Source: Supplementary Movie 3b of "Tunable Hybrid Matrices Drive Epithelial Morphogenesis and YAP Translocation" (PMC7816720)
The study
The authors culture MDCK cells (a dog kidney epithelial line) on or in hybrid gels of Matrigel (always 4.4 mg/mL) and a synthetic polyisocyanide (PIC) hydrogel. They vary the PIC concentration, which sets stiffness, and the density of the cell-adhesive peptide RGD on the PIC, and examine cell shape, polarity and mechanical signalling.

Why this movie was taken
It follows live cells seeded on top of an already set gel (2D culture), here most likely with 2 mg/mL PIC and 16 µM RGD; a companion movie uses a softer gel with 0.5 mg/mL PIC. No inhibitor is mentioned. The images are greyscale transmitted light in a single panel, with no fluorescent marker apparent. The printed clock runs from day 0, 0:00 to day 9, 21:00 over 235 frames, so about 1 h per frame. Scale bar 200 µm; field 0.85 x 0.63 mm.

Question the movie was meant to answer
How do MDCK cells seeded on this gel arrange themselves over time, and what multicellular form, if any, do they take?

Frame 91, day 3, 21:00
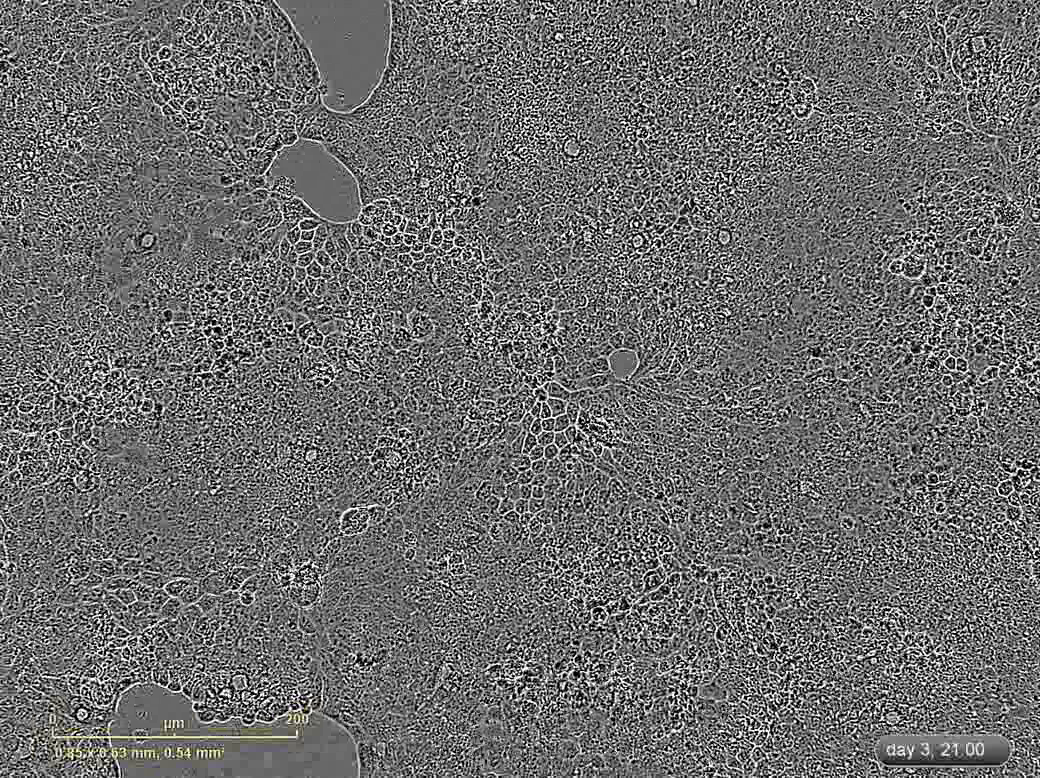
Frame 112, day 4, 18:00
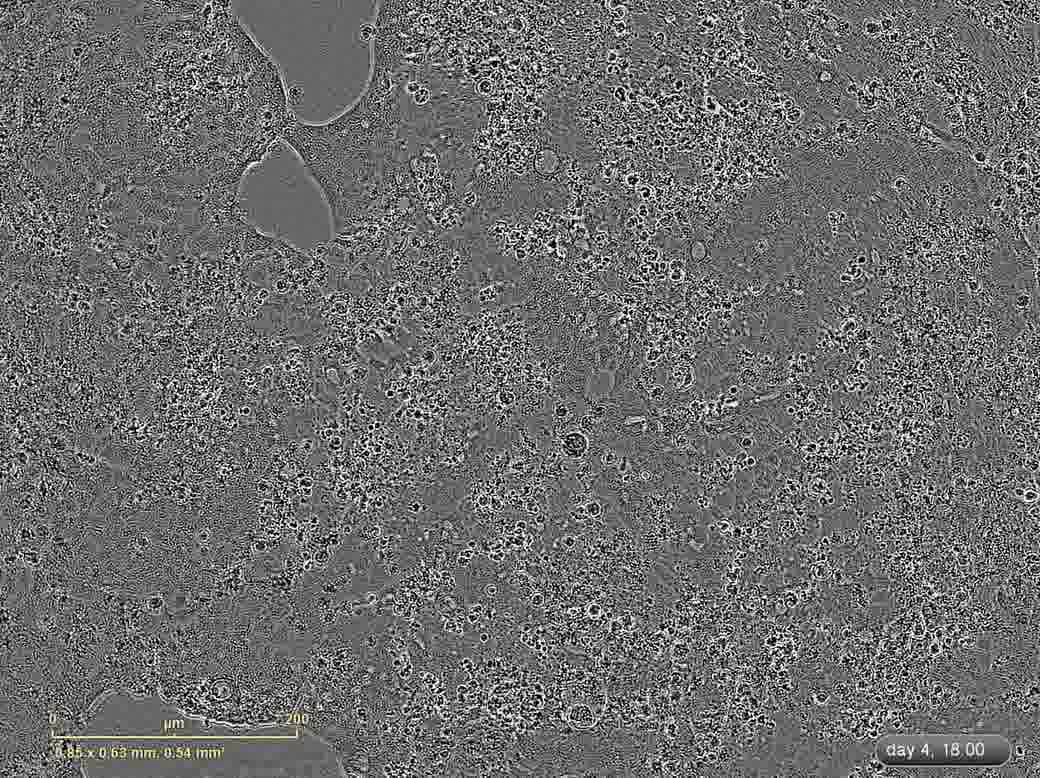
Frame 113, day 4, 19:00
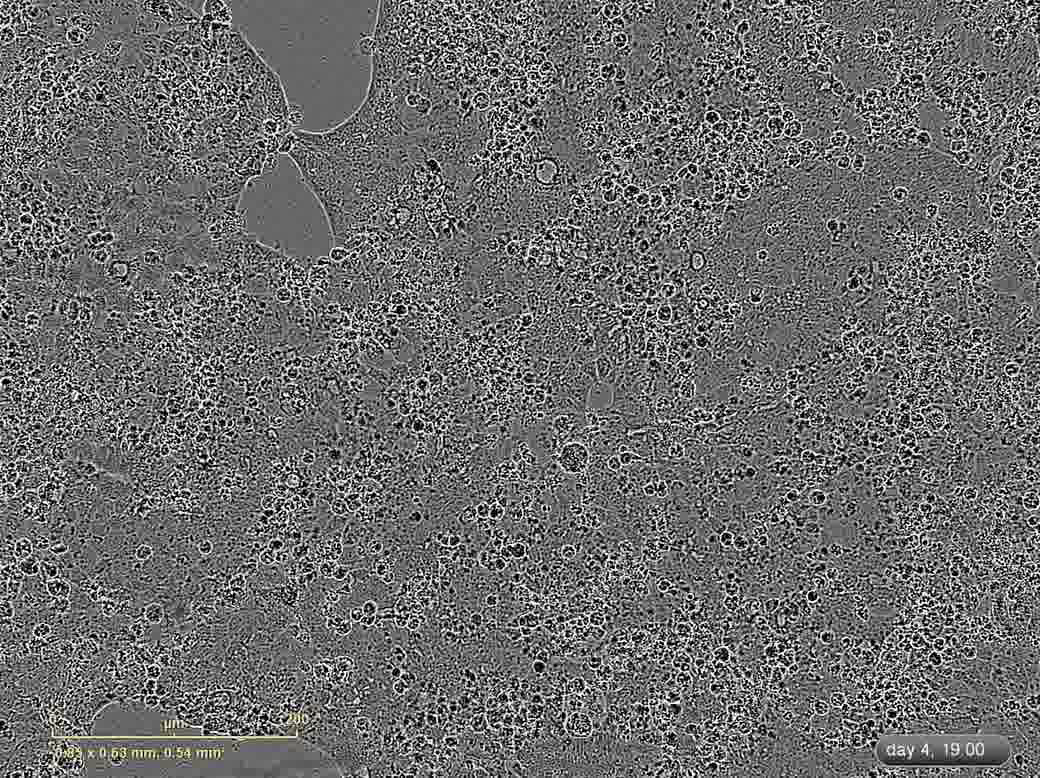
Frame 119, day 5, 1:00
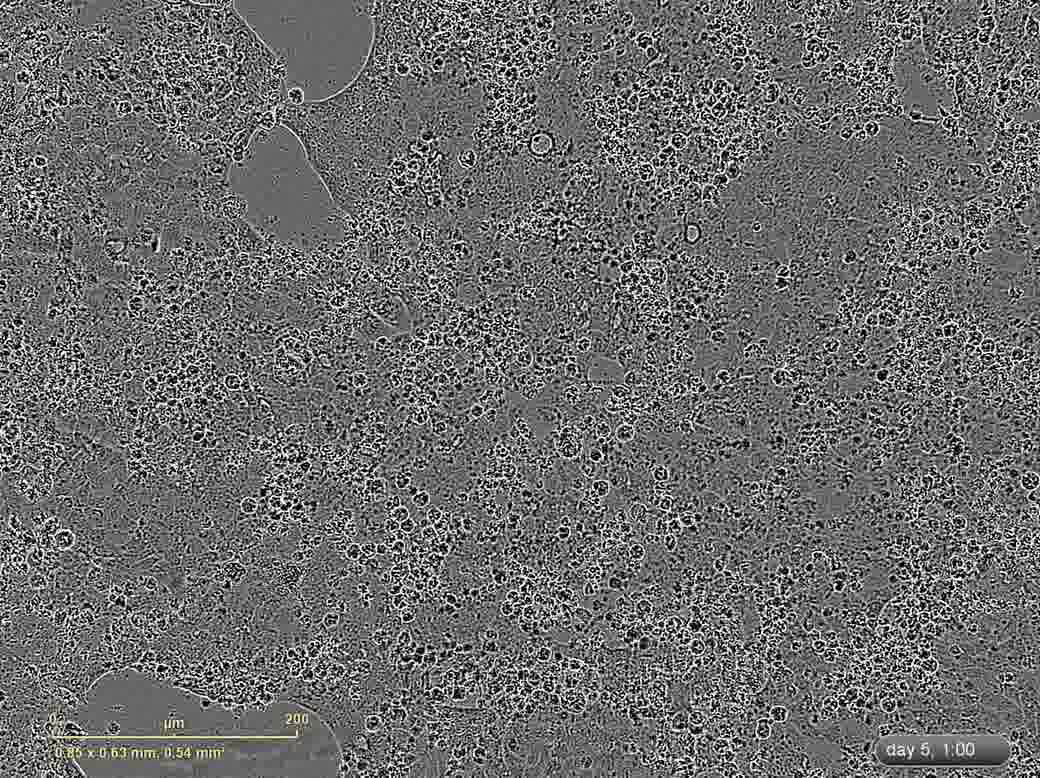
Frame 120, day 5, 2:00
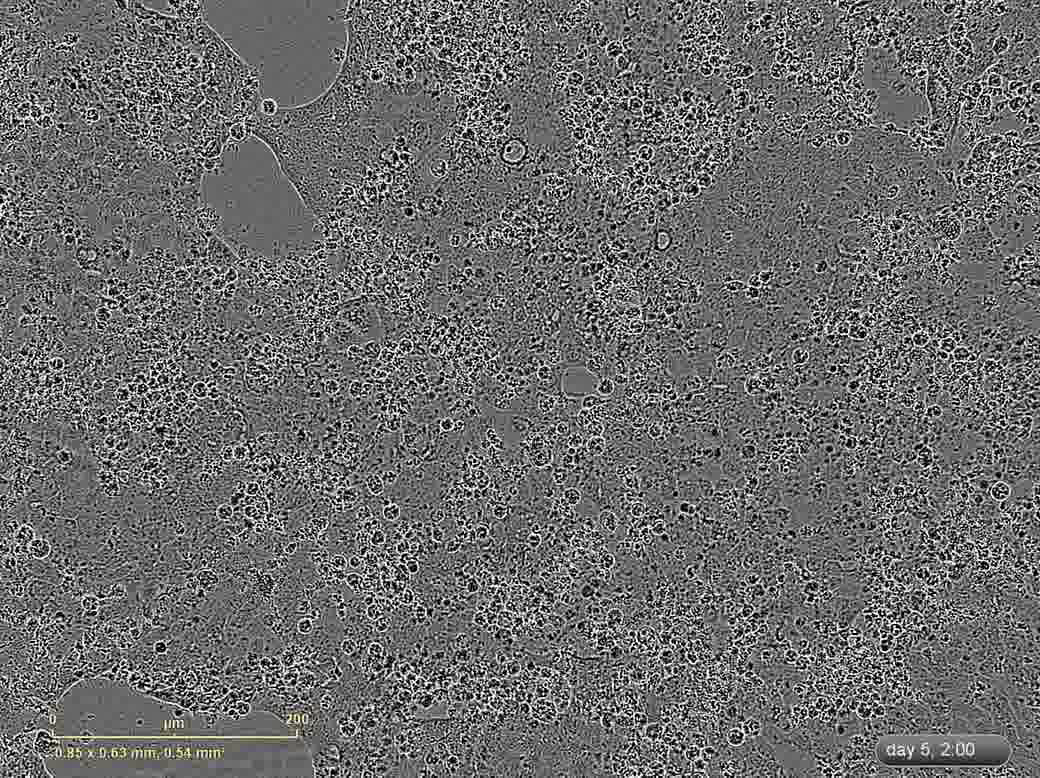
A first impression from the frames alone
A bridge made when one gap was pinched in two survives about six and a half days and is stretched into a thin cord. Seen: cells span the gap at about day 3, 9:00-10:00 and never part, while both neighbouring openings expand greatly. By the last frame the bridge is straight, about 10 µm at its narrowest, with a bright node at one anchor that shifted about 20-25 µm in four hours. Inference: a suspended or weakly attached cord that carries tension and remodels as it lengthens, probably through aligned actomyosin and cadherin junctions. It could also still be stuck to a stiffer or more adhesive line of gel.

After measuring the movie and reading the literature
Cell bridge between two holes thins into cord
In one sheet of kidney cells on a soft gel, a bridge of cells between two growing holes lasted six and a half days, stayed about 20-25 micrometres wide for days, and then narrowed to about 9 micrometres in its last 11 hours.

What cannot be tested comes first: the movie is transmitted light in one plane, so whether the bridge hangs free, carries tension or is glued down is inference. It is one bridge in one field, and the two other movies opened hold no monolayer.

MDCK cells spread to near confluence by day 3, leaving a few bare openings. One narrows at its middle and its sides meet at frames 79-80. It is one object in 9 of 9 frames before and two separate objects in 157 of 157 frames after, to the end, about 6.5 days.

Both openings then enlarge. The lower goes from about 1,800 to about 9,800 um2; the upper also grows but is cut by the field edge.

The picture of steady stretching is too simple. The bridge first widens to about 30 um, then stays near 20-25 um for about two days. In the last 11 hours it narrows in two steps: about 20 to 13-15 um at frames 225-227, when the lower rim moves inward and the bridge straightens, and then to about 9-10 um by frame 235. The movie ends there, so its fate is unknown.

The stage jumps by up to 40-60 pixels, so I registered the movie; background streaks then hold within 5 pixels, on weak correlations. The node truly moves, about 29 um in four hours against a pixel or less for gap debris. But it is a rounded body that first appears inside the bridge at frame 231, not an anchor. I first read it as a cell whose exit thins the bridge. The count went against that: the first thinning step came 4-6 hours before it, and other rounded bodies on or beside the bridge brought no lasting collapse.

A second bridge at upper right lasts over 100 hours between two openings that arose in the confluent sheet. It wanders by 25-30 um and is not thinning steadily. Persistence is therefore not special to the pinched gap, and thinning to a cord is 1 of 2.

My reading is a strip of sheet between two retracting openings, narrowed by contractile concave edges. The paper's fixed gels show actin-lined edges that blebbistatin disrupts. A suspended cord that partly lets go of the gel is the main rival.

No bridge history was found in the text and figures examined. The nearest paper opened concerns suspended contractile keratinocyte sheets (PMC4309897); modelled necking to a thread is also in print (PMC13436786). What remains is the timing in a single MDCK example. Nuclei, actin and paxillin in z, plus a laser cut, would decide.

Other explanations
1) Suspended load-bearing cord, stretched as its ends are pulled: about 25%. For: rapid inward move of the lower rim, straightening and lengthwise texture after frame 224, as if part of the strip let go of the gel. Against: little movement for days before; no height information. 2) Passive remnant stuck to a stiffer or more adhesive line: about 10%. For: near-stationary position for days. Against: visible gel streaks lie to its left, not under it, which does not exclude an invisible line; late straightening; the second bridge wanders. 3) Openings are domes or a second layer: about 4%. Against: this pair descends from uncovered gel. 4) Drift, focus or splice artefact: about 1%. Frame 112 is out of focus but the bridge is there before and after.

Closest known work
Nearest opened: PMC4309897 (passages): keratinocytes close non-adhesive gaps as suspended contractile sheets; it cites earlier suspended keratinocyte bridges (Vedula 2014, Nat Mater, not opened). Same: multicellular strips or edges under actomyosin contraction. Differs: patterned non-adhesive areas, keratinocytes, closure in hours. PMC13436786 (passages): vertex model in which stretched epithelium necks and collapses to a thin thread before rupture, likened to Trichoplax. Same shape change; differs in being a simulation under imposed stretch. PMC13469578 (passages): model of hole opening, citing Sonam 2023 (PMC7614076, not in the open collection), where MDCK sheets open holes on soft but not stiff gels. Same: MDCK, soft gel, holes; bridges not found in the passages read. PMC7816720 (source): actin-lined gap edges only. Left as new: the days-long timing in one MDCK bridge on a uniform soft gel.

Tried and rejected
Cell loss as the trigger: rejected for the first thinning step, which came 4-6 h before the rounded body; other rounded bodies lie on or beside the bridge, e.g. frames 120, 165, 175 and 210, and no lasting collapse follows them. Mask widths carry a margin of roughly 10-14 um and leak, so they served only for separation and trend. Raw node displacement rejected for stage jitter. Frame-to-frame correlation did not separate bridge from confluent tissue. No streak was seen under the bridge.

